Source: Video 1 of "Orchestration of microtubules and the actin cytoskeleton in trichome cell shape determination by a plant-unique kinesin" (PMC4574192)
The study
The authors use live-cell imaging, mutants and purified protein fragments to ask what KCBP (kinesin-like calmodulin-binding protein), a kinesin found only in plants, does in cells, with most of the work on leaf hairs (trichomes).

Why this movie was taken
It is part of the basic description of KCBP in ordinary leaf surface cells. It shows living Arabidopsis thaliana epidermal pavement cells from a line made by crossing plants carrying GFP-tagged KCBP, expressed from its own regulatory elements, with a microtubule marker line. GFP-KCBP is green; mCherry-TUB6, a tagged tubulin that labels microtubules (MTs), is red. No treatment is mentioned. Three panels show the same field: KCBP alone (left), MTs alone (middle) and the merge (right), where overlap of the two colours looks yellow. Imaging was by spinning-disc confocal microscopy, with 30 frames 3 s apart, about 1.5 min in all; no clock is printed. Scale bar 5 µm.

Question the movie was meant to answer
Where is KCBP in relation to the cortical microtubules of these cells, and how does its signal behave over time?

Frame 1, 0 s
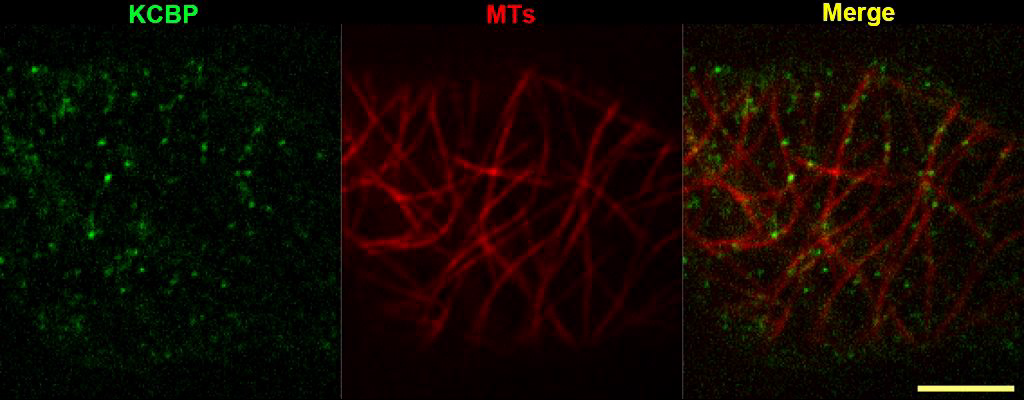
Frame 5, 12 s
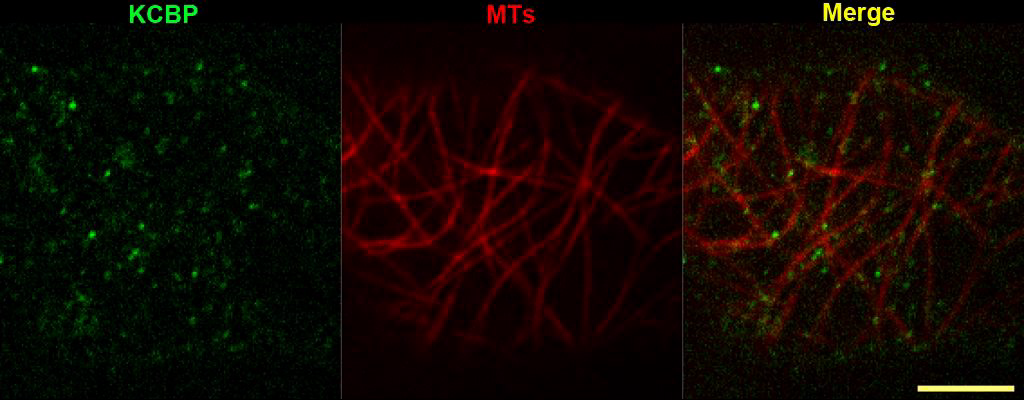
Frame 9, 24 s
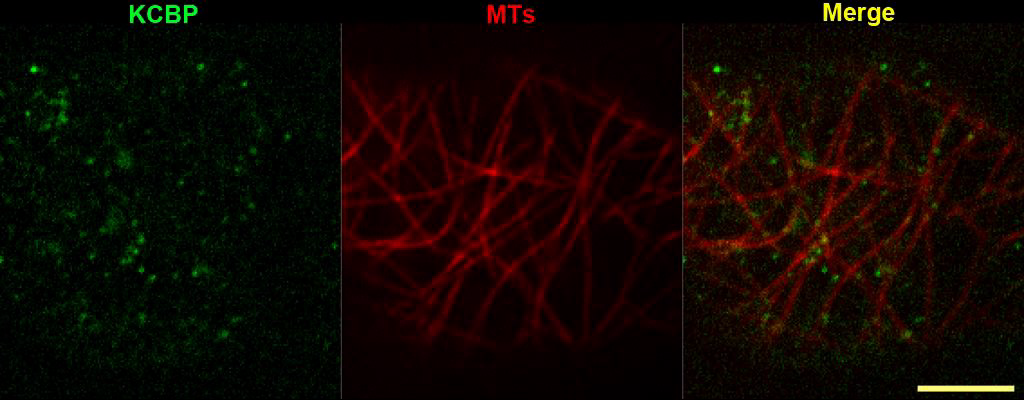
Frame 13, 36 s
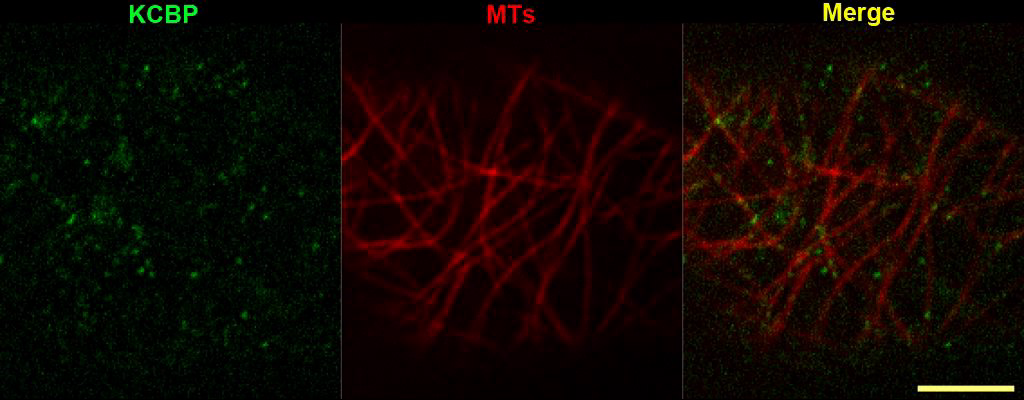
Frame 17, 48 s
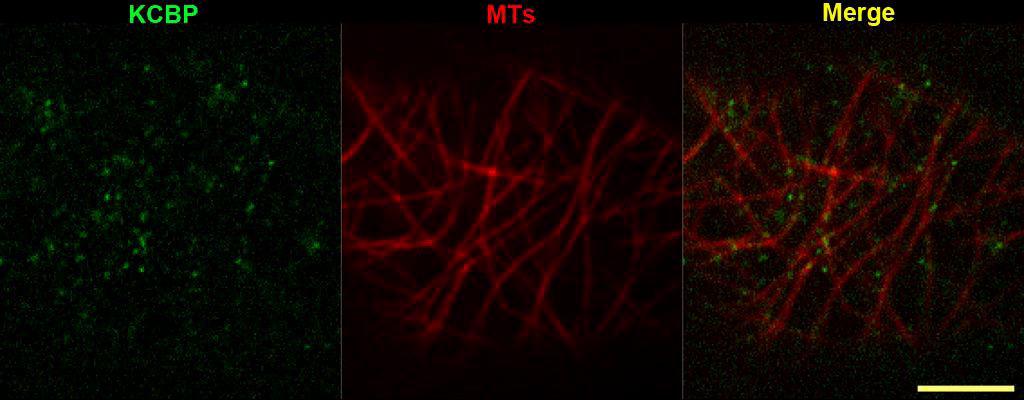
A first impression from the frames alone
Long-lived immobile KCBP puncta sit beside, not on, visible microtubules. Seen: one punctum beside the track below the crossings keeps its place from 0 to about 69 s, and another in a nearby gap keeps its place for most of 0-51 s, while most puncta turn over in seconds. Neither lies on clear polymer, and puncta on tracks do not outlast those off them. Known: KCBP has a MyTH4-FERM tail, a module type that in myosins binds cargo, membrane or cytoskeletal partners. Inference: a subset of KCBP may be anchored at the plasma membrane or cortex independently of microtubules. This would be a stationary pool distinct from the lattice-bound one, and could tether microtubules or actin locally.

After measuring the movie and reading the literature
Long-lived KCBP spots beside microtubules in one cell
In the one leaf surface cell filmed, 12 of the 14 motor-protein (KCBP) spots that stayed put for 42-75 seconds lay beside rather than on the nearest visible microtubule, but a second movie of a stem cell did not show this, and what holds the spots is untested.

First the limits. This rests on one cell. The only other movie with both channels, a hypocotyl cell, did not repeat it and leaned the other way. No drug, membrane or actin marker, domain deletion or untagged control is available here, so what holds the spots is untested.

KCBP is a plant kinesin with a MyTH4-FERM tail. In the source paper most GFP-KCBP spots dwell about 16 s on cortical microtubules, and a small portion is said to stay immobilized on microtubules for longer.

The reported spots are real. The one beside the central track keeps its place to within a pixel for about 72 s; its neighbour in the gap does so for about 54 s, blinking off and coming back at the same place. In all, 14 spots stayed still for at least 42 s, and 12 of them lay more than 0.16 µm from the nearest ridge centreline. Nine of 14 sit in a clear dip of tubulin signal; two have tubulin at their centre. Two of 194 tracks on polymer lasted 42 s, against 12 of 139 in gaps (p=0.001), or 2 against 9 if only still tracks count. The direction is the same at 12 of 12 analysis settings.

Several measurements go against a strong reading. A shorter lifetime cut loses significance, tracks of 7-13 frames are the most on-polymer class, and a 3-pixel shift of one channel to the left removes the effect, although the measured offset is the other way. Fixed-site decay, which needs no linking, is no slower off tracks. Most long-lived spots have a ridge on the same side, about 0.4 µm away. Seven of 22 long tracks end together near frame 25 for no known reason. Drift, hot pixels and frozen video blocks were excluded.

The likeliest explanation is that some foci in this cell are held by something other than the adjacent lattice. Attachment to a microtubule flank, a labelled compartment and chance in a small tail remain open. The proposed membrane or MyTH4-FERM anchor is an inference from other work: FERM binding to F-actin in vitro, KCBP in microtubule-depleted trichome zones, and a paper title on cortical retention in dividing cells (not opened).

The paper thus partly reports this. What is left as new is the position of the immobile minority in Video 1. The decisive next step is to time spots on and off polymer in several cells, before and after oryzalin.

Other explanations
1. Flank or fork of the neighbouring microtubule, or something lodged beside it (0.2). For: 11 of 14 foci average 0.13-0.3 or so to 0.38 µm from a ridge, A lies in a fork, most have a ridge on the same side. Against: C, at 0.63 µm, and N, at 0.42 µm.
2. Labelled or autofluorescent compartment, such as an endosome or ER-plasma membrane contact (0.2). For: such contacts are stable cortical puncta (general knowledge; listings); no untagged control. Against: same width as short-lived spots; I blinks. Neither excludes it.
3. Faint or out-of-focus microtubule under each focus (0.15). For: G and H have red at the centre; tubulin marker is dim. Against: 9 of 14 sit in red dips.
4. Chance or linking effect in a small tail (0.15). For: 14 puncta, one cell, cut-dependent p, no link-free difference, opposite lean in Video 2. Against: same direction at 12/12 settings.
5. Hot pixels, frozen blocks, drift (under 0.03). The rivals overlap, so these odds are rough.

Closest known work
Nearest opened: PMC4574192 (source, opened). Same: an immobile minority of KCBP puncta in these movies, and KCBP in microtubule-depleted trichome zones. Differs: it puts the immobile puncta on microtubules. Left as new: only that in Video 1 12 of 14 lie off ridge centrelines.
Buschmann et al. 2015, J Cell Sci (not opened; title read in PMC12516131's reference list): 'Arabidopsis KCBP interacts with AIR9 but stays in the cortical division zone throughout mitosis via its MyTH4-FERM domain'. Cortical retention in dividing cells, not interphase foci.
PMC12516131 (opened, passages): POK2 kinesin-12 tail; different kinesin.
PMC4265151 (opened, passages): PERK-KIPK-KCBP interactions; possible membrane link, no foci dynamics in the passages read.
PMC5074588 (opened, passages): TCS1, a KCBP partner, in puncta along microtubules in pavement cells.
PMC5100027 (search listing only): ER-plasma membrane contact sites.

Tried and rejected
Replication of the off-track preference in Video 2: failed, with an opposite lean. General rule that off-track puncta last longer: rejected; link-free decay is equal, and lower far off tracks at 60 s. Frozen blocks or a keyframe refresh near frame 25: rejected, but of 22 tracks lasting >=14 frames 7 end at frames 24-26 and 7 at the last frame; red sharpness is steady and the cluster is unexplained. Drift, hot pixels, shared focus flicker (mean pairwise correlation 0.02): rejected. Misregistration: not supported, but the result is sensitive to a 3 px shift.

